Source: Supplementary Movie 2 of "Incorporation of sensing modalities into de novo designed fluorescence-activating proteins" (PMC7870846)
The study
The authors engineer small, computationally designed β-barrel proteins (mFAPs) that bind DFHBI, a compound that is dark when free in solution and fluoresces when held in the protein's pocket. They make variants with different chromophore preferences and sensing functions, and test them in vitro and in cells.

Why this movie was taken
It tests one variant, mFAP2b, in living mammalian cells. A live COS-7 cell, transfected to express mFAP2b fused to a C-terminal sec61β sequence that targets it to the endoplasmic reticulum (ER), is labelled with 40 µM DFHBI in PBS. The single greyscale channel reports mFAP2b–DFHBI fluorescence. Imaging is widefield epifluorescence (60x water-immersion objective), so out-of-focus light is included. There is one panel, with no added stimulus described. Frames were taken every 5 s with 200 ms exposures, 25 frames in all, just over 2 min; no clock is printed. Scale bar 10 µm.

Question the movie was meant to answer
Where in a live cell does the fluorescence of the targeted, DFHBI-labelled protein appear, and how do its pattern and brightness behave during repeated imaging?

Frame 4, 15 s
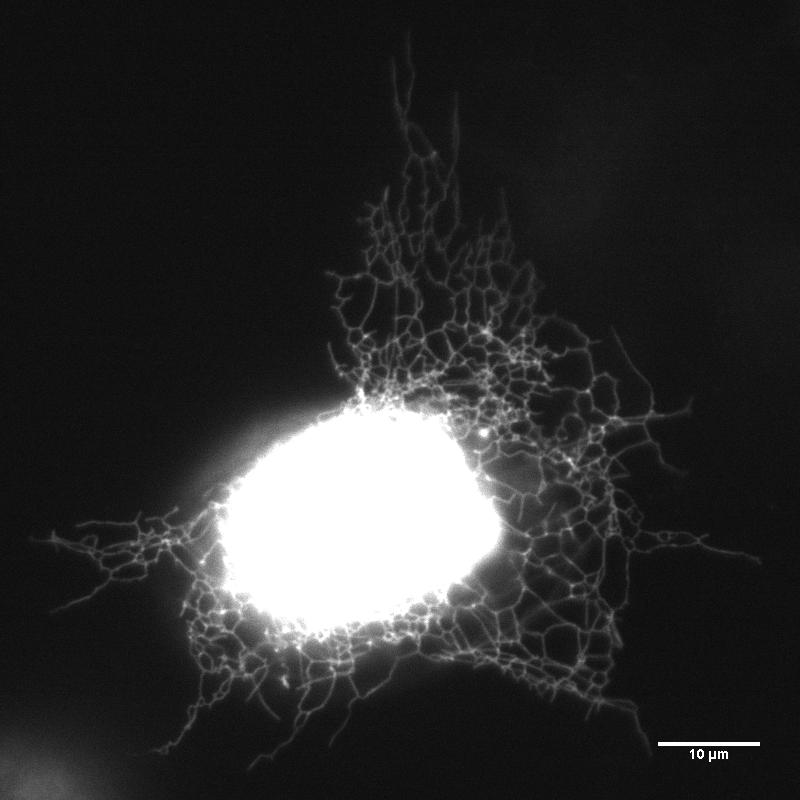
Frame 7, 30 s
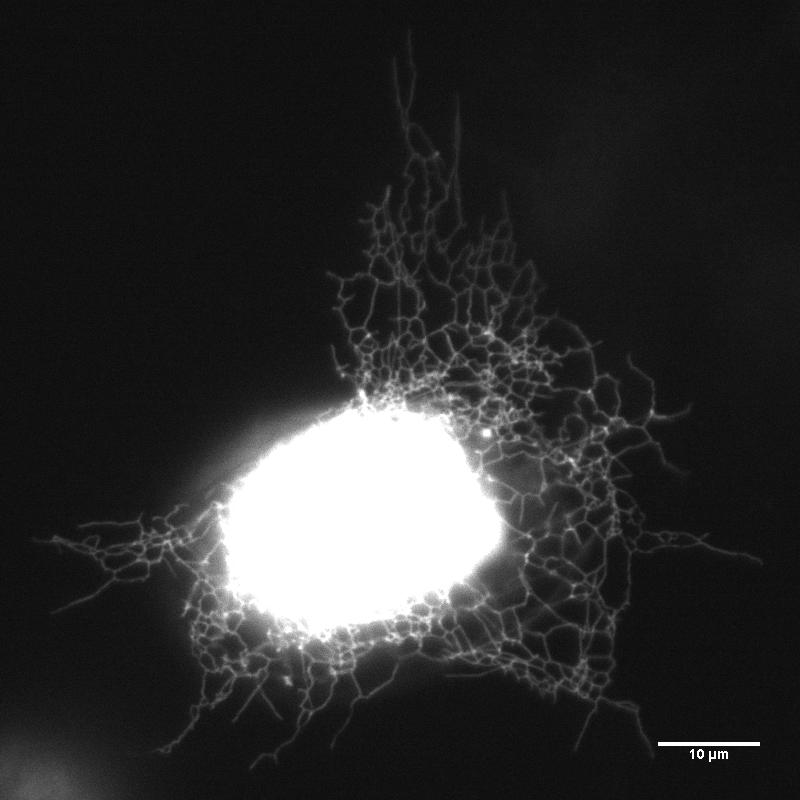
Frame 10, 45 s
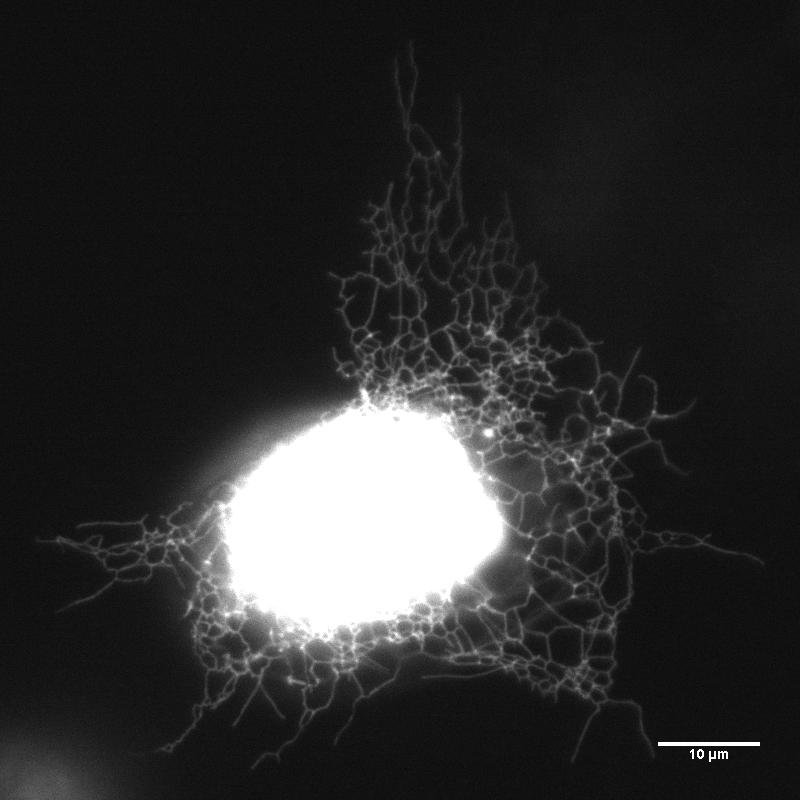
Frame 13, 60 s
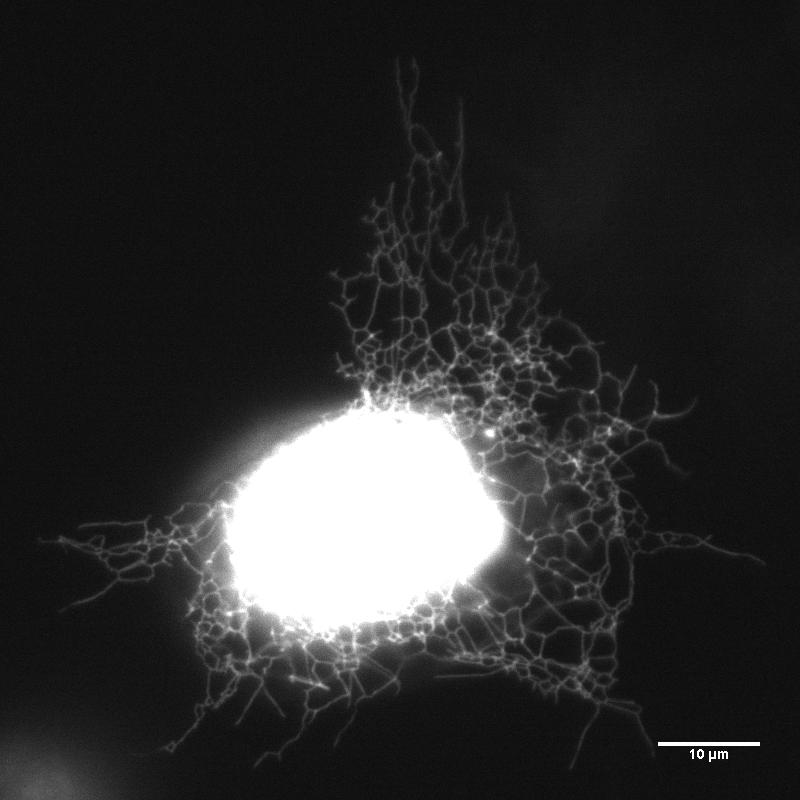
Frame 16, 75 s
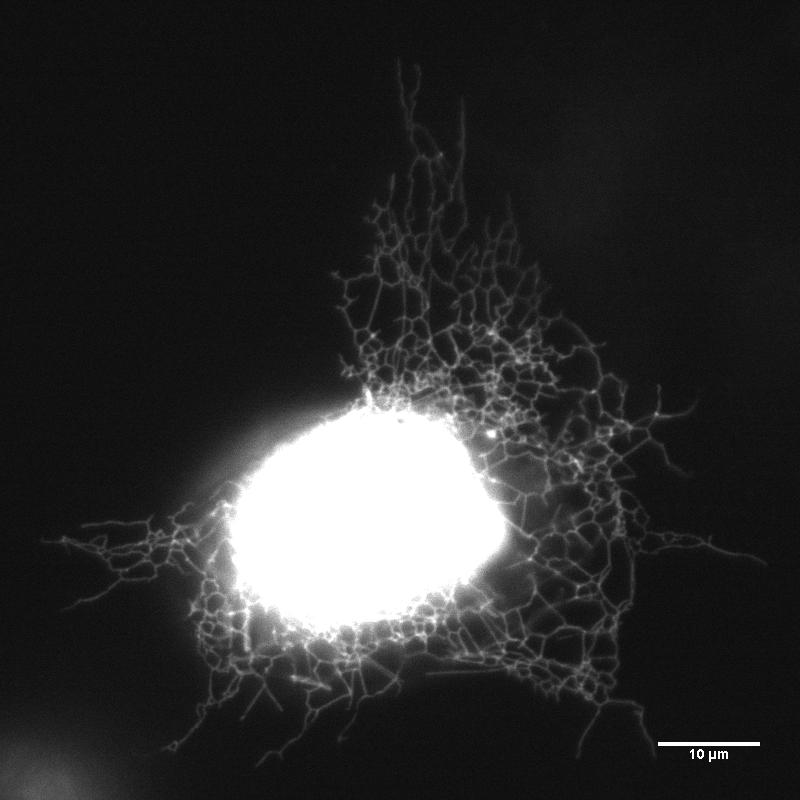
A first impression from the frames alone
Two ER tubules explore nearly the same line from opposite ends at different times. Seen: one long free tubule occupies the corridor from the lateral side from about 25 to 80 s, then recoils and shrinks. After that a spur from the other end advances in bursts along a similar line and is several micrometres longer by 120 s. Established: ER tubules slide along microtubules and can ride their growing ends. Inference: a persistent track, or antiparallel tracks, may outlast a tubule's detachment and be reused in the other direction by an opposite motor. The late advance follows release of the first tubule, so competition for the track is possible, but one sequence cannot show it.

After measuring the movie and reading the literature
Opposing ER tubules run near, not along, one line
In one cell, two thin tubes of the internal membrane network grew through the same gap from opposite ends, but for most of their length their paths lay about half to one micrometre apart and the second set out before the first sprang back, so the movie does not show that they took turns on one track.

What this movie cannot settle comes first: there is one opposed pair in one cell, no microtubule image and no motor inhibition, and the other movies cannot test it (0 of 2).

The endoplasmic reticulum along the cell's lower edge borders a concave gap. Two long free tubules cross it from opposite ends. Tubule A is long from 30 s, reaches about 8 µm at 45 s, holds about 7 µm until 80 s, then loses about 3 µm within one 5 s frame and turns wavy, as a tensioned tube does when its tip lets go. Tubule B grows in bursts from the other side, from 1.7 µm at 80 s to 8.5 µm at 120 s, with one short retreat. These parts of the observation are sound; smooth drift and repeated frames do not explain them.

Two parts need correction. First, order: B is visible at 75-80 s, while A is fully extended and their tips are about 1.6 µm apart. B's main advance follows A's release, but its start does not. Second, the line: B's final path lies on the outer side of A by median in 11 of 11 traced frames under all five drift corrections. Against A's last four positions the gap is 0.52-1.07 µm, with no near-coincidence in 20 of 20 comparisons, while B retraces itself to about 0.04 µm.

Some measurements go against this reading. For A's earlier positions (30-60 s) the gap depends on the drift correction, 0.10-0.73 µm, and B's outer end can lie within 0.15 µm of A for up to 1.7 µm, or for none of its length. A shared outer stretch is therefore possible. My idea that B continues an inner tubule through its junction also failed: their angles differ.

Closeness alone proves little. Two random edge-parallel lines in a 3 µm strip lie within 0.55 µm a third of the time, and at 40 s a further tubule ran parallel to A 1.24 µm away. The strip width is inferred.

The best reading, about 0.7, is two ordinary, largely independent extensions. A track pulled aside by A and relaxing before B used part of it stands at about 0.15. Which motor or microtubule end drove either tubule is untested. Extension and retraction after release are established. The source paper uses the movie only to show labelling; Figs 1, 2 and 5 show nothing of these tubules.

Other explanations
(1) One flexible track that moved: carried A, was pulled inward with it (A swept 0.45 µm, f10-17), relaxed outward after release, then carried the outer part of B. For: A does move sideways, and B's outer end fits A's early position better than its late one. Against: B's first segment was already outside A while A was still attached and about 1.6 µm tip to tip away; no filament is seen; B's path hardly moved from f21 to f25 (0.08 µm). About 0.15.
(2) One fixed track reused in the opposite direction, as proposed. For: up to 1.7 µm of possible overlap near A's root. Against: the longer inner part of B is offset, curvature differs (-10 degrees against -7 to +4), and no overlap with f14-f17. About 0.07.
(3) Competition or release: A's detachment freed B. For: B's large steps (f20-25) come after recoil at f17-18. Against: B began first and waited about 10-15 s after the release; one sequence cannot tell this from chance. About 0.05, overlapping with (1) and (2).
(4) Artefact of drift, focus or repeated frames. Against: drift is smooth, frame-to-frame differences are steady with no repeats, and both tubules are sharp ridges over many frames. Drift does limit the separation measurement for f7-f13. Under 0.02 for the tubules themselves.
Kinesin-1, dynein, growing microtubule ends and hitchhiking are untested.

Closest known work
Nearest: PMC8472773 (opened), a review of ER morphology and dynamics: tubules slide on microtubules by kinesin-1 and dynein, hitchhike on late endosomes/lysosomes, or ride growing or shrinking microtubule ends. Same: extension of free tubules in cultured cells. Differs: the passages read do not describe two tubules using one line from opposite ends. Left as new: only the description of this one opposed pair, since shared use is not shown.
PMC7090928 (opened): reconstituted membrane tubes on dynamic microtubules extend, detach or follow depolymerising ends, retract and extend again. Same: extension, release, retraction. Differs: in vitro, microtubules imaged, no opposed tubules in the passages read.
PMC8355327 (opened): tubule dynamics in Vero and MRC5 cells; notes rapid active extensions but analyses tubules attached at both ends.
PMC6933510 (opened): distinguishes sliding on stable microtubules from tip attachment.
PMC8732269 (opened): only references returned for the words searched; its abstract says ER proteins prefer differently modified microtubules.
PMC6314542 (not opened): STED survey of ER dynamics, abstract only.

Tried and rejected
Whole-region phase correlation gave inconsistent drift (one region near zero); band-passed local correlation replaced it. Automatic ridge walkers lost B at f24-25 and overran A's tip; guided Gaussian fits inside the visible tip limits replaced them. Two scripts failed (an unsupported option; a missing file). A cell edge could not be found in the haze, which falls smoothly, so the corridor width is inferred. My earlier statement that the conclusion does not depend on drift correction was too broad: it holds for A at f14-f17, not for the early overlap. Collinearity of B with an inner tubule was tested and not supported.

